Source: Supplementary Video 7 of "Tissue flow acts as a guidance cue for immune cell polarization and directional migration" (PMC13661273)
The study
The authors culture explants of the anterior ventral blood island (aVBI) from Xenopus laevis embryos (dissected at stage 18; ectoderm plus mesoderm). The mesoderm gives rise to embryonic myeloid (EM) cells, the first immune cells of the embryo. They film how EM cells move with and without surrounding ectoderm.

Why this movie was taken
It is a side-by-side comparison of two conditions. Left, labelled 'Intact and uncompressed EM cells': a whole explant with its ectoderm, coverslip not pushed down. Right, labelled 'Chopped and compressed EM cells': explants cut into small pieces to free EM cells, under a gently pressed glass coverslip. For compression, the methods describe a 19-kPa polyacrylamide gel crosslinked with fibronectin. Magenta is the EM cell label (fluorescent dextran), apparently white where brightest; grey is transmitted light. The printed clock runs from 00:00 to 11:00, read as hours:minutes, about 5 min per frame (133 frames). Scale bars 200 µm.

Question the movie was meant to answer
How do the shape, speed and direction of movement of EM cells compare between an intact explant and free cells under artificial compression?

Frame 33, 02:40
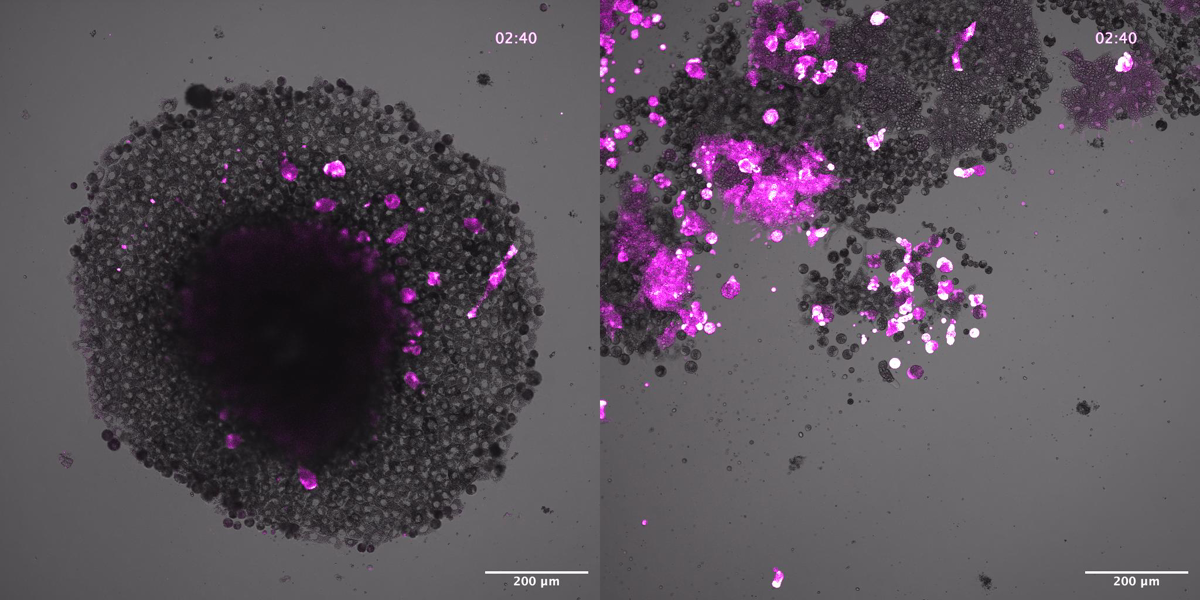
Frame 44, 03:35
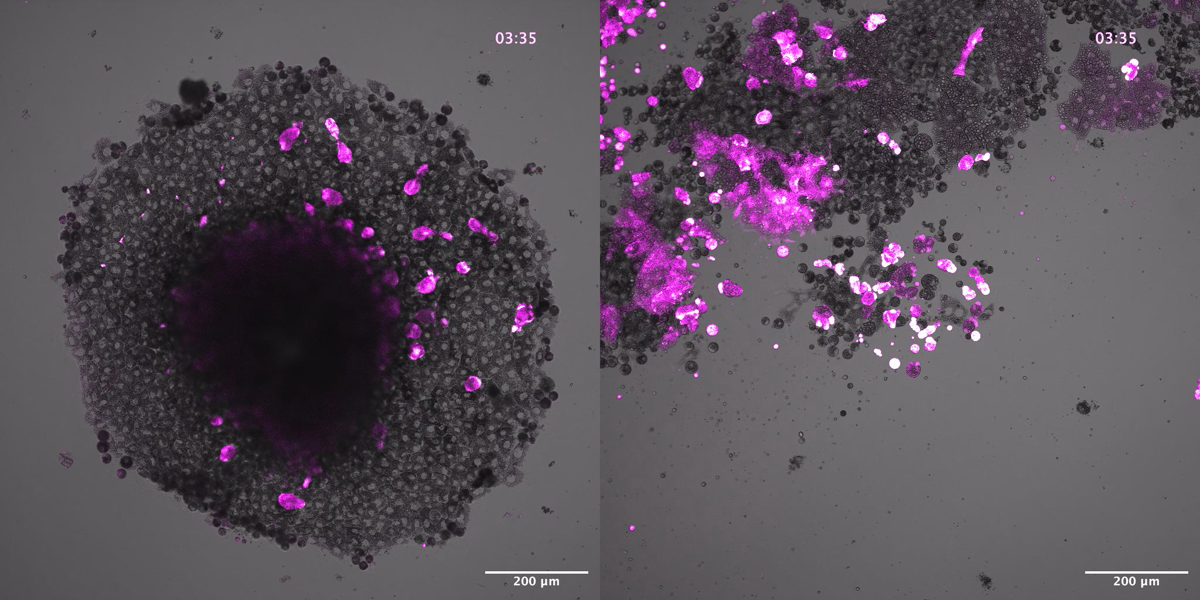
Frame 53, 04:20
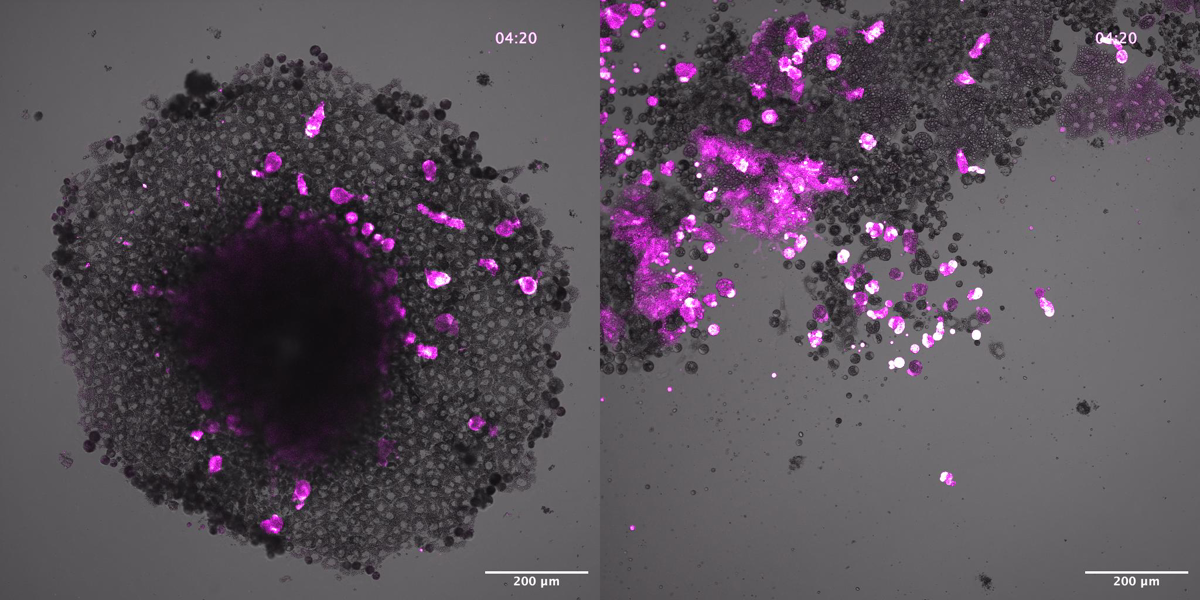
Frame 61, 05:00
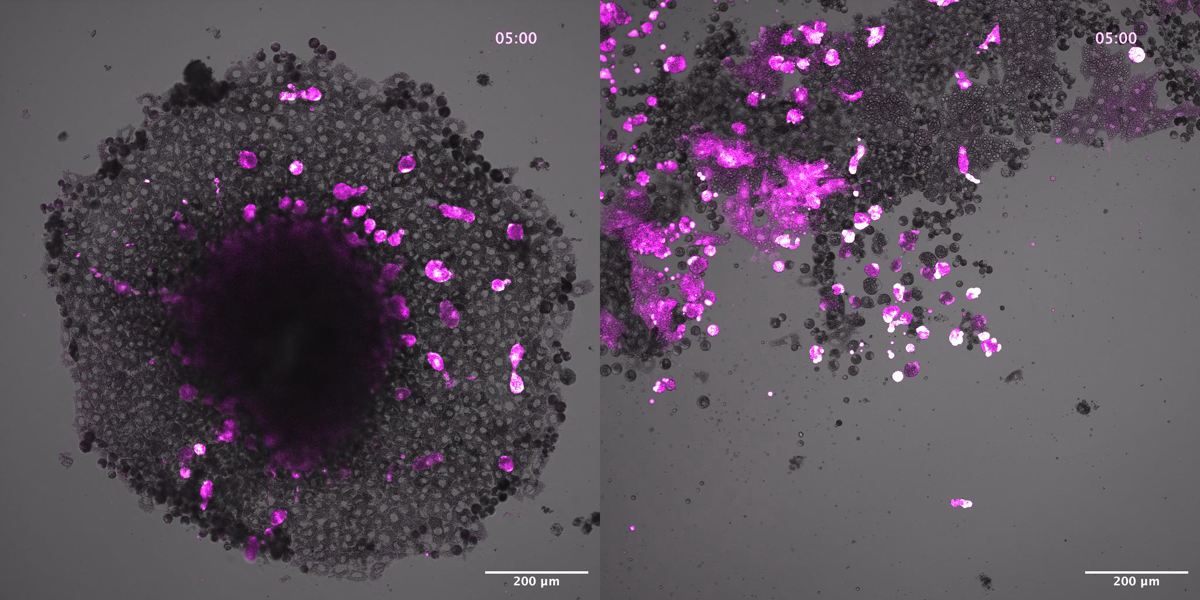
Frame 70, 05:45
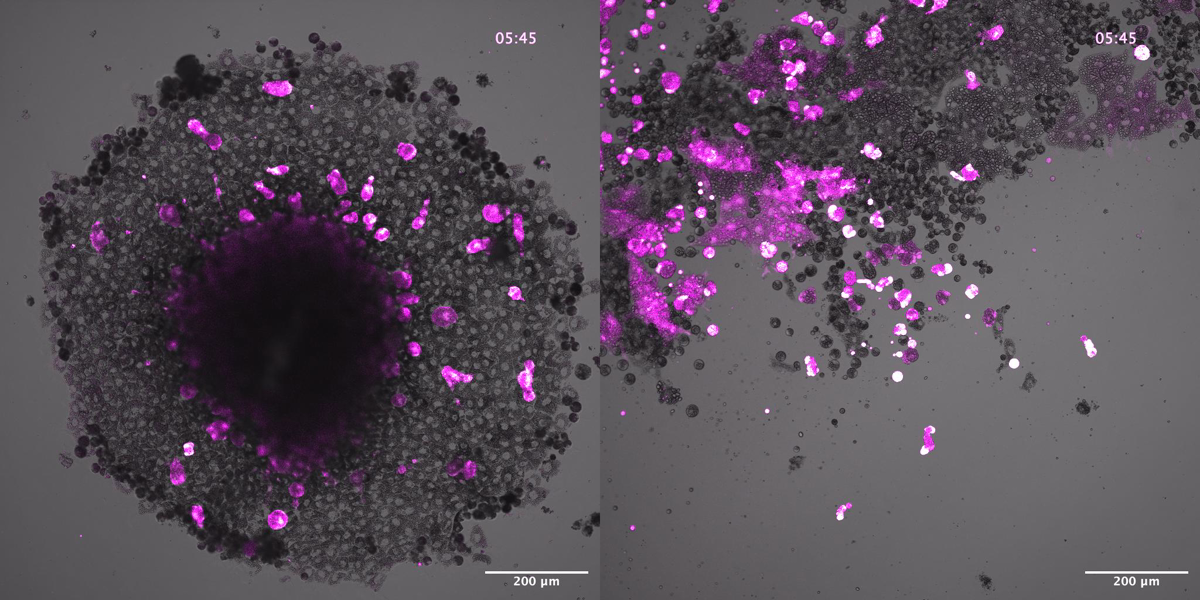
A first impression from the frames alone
EM cells that reach the explant edge stop or turn along it, and none is seen leaving onto bare substrate. Frames: labelled cells near the rim form margin-parallel strands or long cells (about 02:40-03:05, 04:05-05:20, 05:55 and 11:00), or they round up there. I see no labelled cell crossing the visible margin or crawling into the late gaps. Freed cells on open substrate under a coverslip do travel. Inference: EM cells may need a roof, either ectoderm or coverslip, so the edge of the tissue is the edge of their permissive space. The rim would then be a natural test of confinement inside the control panel. Alternatives are adhesion to ectoderm, a sealed or folded margin, or a repulsive edge. The explant outgrows the field late, so part of the margin is unseen.

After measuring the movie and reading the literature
Frog immune cells do leave the explant edge
Labelled frog immune cells reaching the edge of a tissue explant slow and round up but are not held in: in this movie three cross the outer margin and two more lie in gaps, and labelled cells also lie outside 5 of 6 whole explants in the paper's other movies.

Two needed tests are missing: exits per arrival, which requires validated tracks, and changing the roof above a rim, which requires an experiment. What follows rejects an absolute barrier; it does not measure how readily cells leave.

The first reader proposed that embryonic myeloid (EM) cells stop or turn at the explant rim, never leave or enter late gaps, and may need a roof. At full resolution the negative fails. Five labelled cells at four sites are off the sheet after frame 87: one at the right margin, one at the left, one at the upper right, and two blebbing cells in a lower-right gap. A sixth event is ambiguous. The gap cells may have been stranded by tearing, and the upper-right cell makes only 17 µm net progress. No exit was found before frame 87, but almost no cells were near the margin then (13 blob-frames within 30 µm up to frame 75).

Part of the observation holds. Near the margin, outward velocity falls from 0.8 µm/min to about zero and cells are rounder. Alignment along the margin is barely above chance (48.9°, random 45°).

In other movies, labelled cells lie outside 5 of 6 intact explants. The exception is a stage 14-15 explant with few cells at its rim. The best test is Video 3: in its debris-free right half, cells outside rise from 0 at frames 60-80 to 20 and 25 at frames 160 and 190, then 13 and 17, with emergence visible in close-up. Most of these peaks are dim, and a strict threshold leaves 0-5.

Was there a roof? Standard explants had their coverslip removed and were imaged under open medium. For the main movie the caption says only that it was not pushed down, so a non-touching coverslip is possible there. That Video 3 used the standard set-up is inferred.

The source paper already reports the opposite of a barrier. It compares native with free outside cells, shows myosin scattering outside the boundary (Fig. 2d caption), and tracks native cells only to the edge. In the Peer Review File the authors say native cells 'escape outside' and change shape at once. No figure images were available.

Conclusion: a permeable margin (about 92%); a roof requirement is about 4%. That rounding results from lost ectodermal guidance is the authors' view, untested here. A late rim band in Video 3 may reflect partial retention or simple slowing; it is absent or unclear at frames 115-130 and varies with threshold. Interest is low.

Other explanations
1. Roof required to leave (reader): about 4%. For: compressed cells are faster (8.2 versus 1.9 µm/min, paper). Against: Video 3 exits, and uncompressed free cells still move. Not fully closed, because roof height was never varied at a rim.

2. Sticky, partly retaining rim, compatible with the main explanation: about 35%. For: in Video 3's right half at threshold 40, peaks per 10^4 µm² at 0-25 µm inside are 5.6, 3.9, 4.9 and 2.8 (frames 160, 190, 215, 240), versus 0.3-1.1 at 50-180 µm. Against: no clear enrichment at frames 115 (2.2 versus 1.9-2.3) and 130 (2.3 versus 0.8-1.5), and the contrast depends on threshold because round cells are brighter. Slowing alone would also make a pile-up.

3. Sealed or repulsive margin: about 2%. Against: checks.

4. Gap cells stranded by tearing rather than crawling out: about 40% for those two cells. They bleb and move, but this does not show that they left by themselves.

5. Outside cells shed at dissection rather than crossing: cannot be excluded for some in Video 1, where some are outside early; unlikely in Video 3, where the right half has 0 outside until frame 80 at threshold 40.

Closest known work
PMC13661273 (source, opened): nearest. Same cells, same edge; with its Peer Review File it already reports exit, rounding and scattered myosin. Left over: only rim enrichment and slight edge orientation, neither established here.

PMC12486203 (opened at keyword passages): BV2 microglia-like cells with and without agarose. Same theme of confinement, no tissue edge.

Abstracts only, not opened: PMC9763939 and PMC10635396 (amoeboid motion in confinement); PMC13607135 (Xenopus primitive myeloid metabolism).

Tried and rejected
- Orientation against margin: near random. Heading: loss of outward velocity, no clear turn. Steps are unvalidated nearest-neighbour links at 5 min, and blobs near the image border were dropped.
- Bare-ring detector misses cells touching sheet or debris; crossings were therefore judged by eye.
- First Video 3 count, whole panel (99 outside at frame 240), is replaced by the right-half count because the left contains a debris heap and the low threshold gave 5 false peaks at frame 20.
- Automatic outlines failed for Video 1 early frames and for much of Video 10's right panel; those outside counts are not used.
- A 3-4 fold rim figure is not kept as a number, because the ratio changes with threshold.

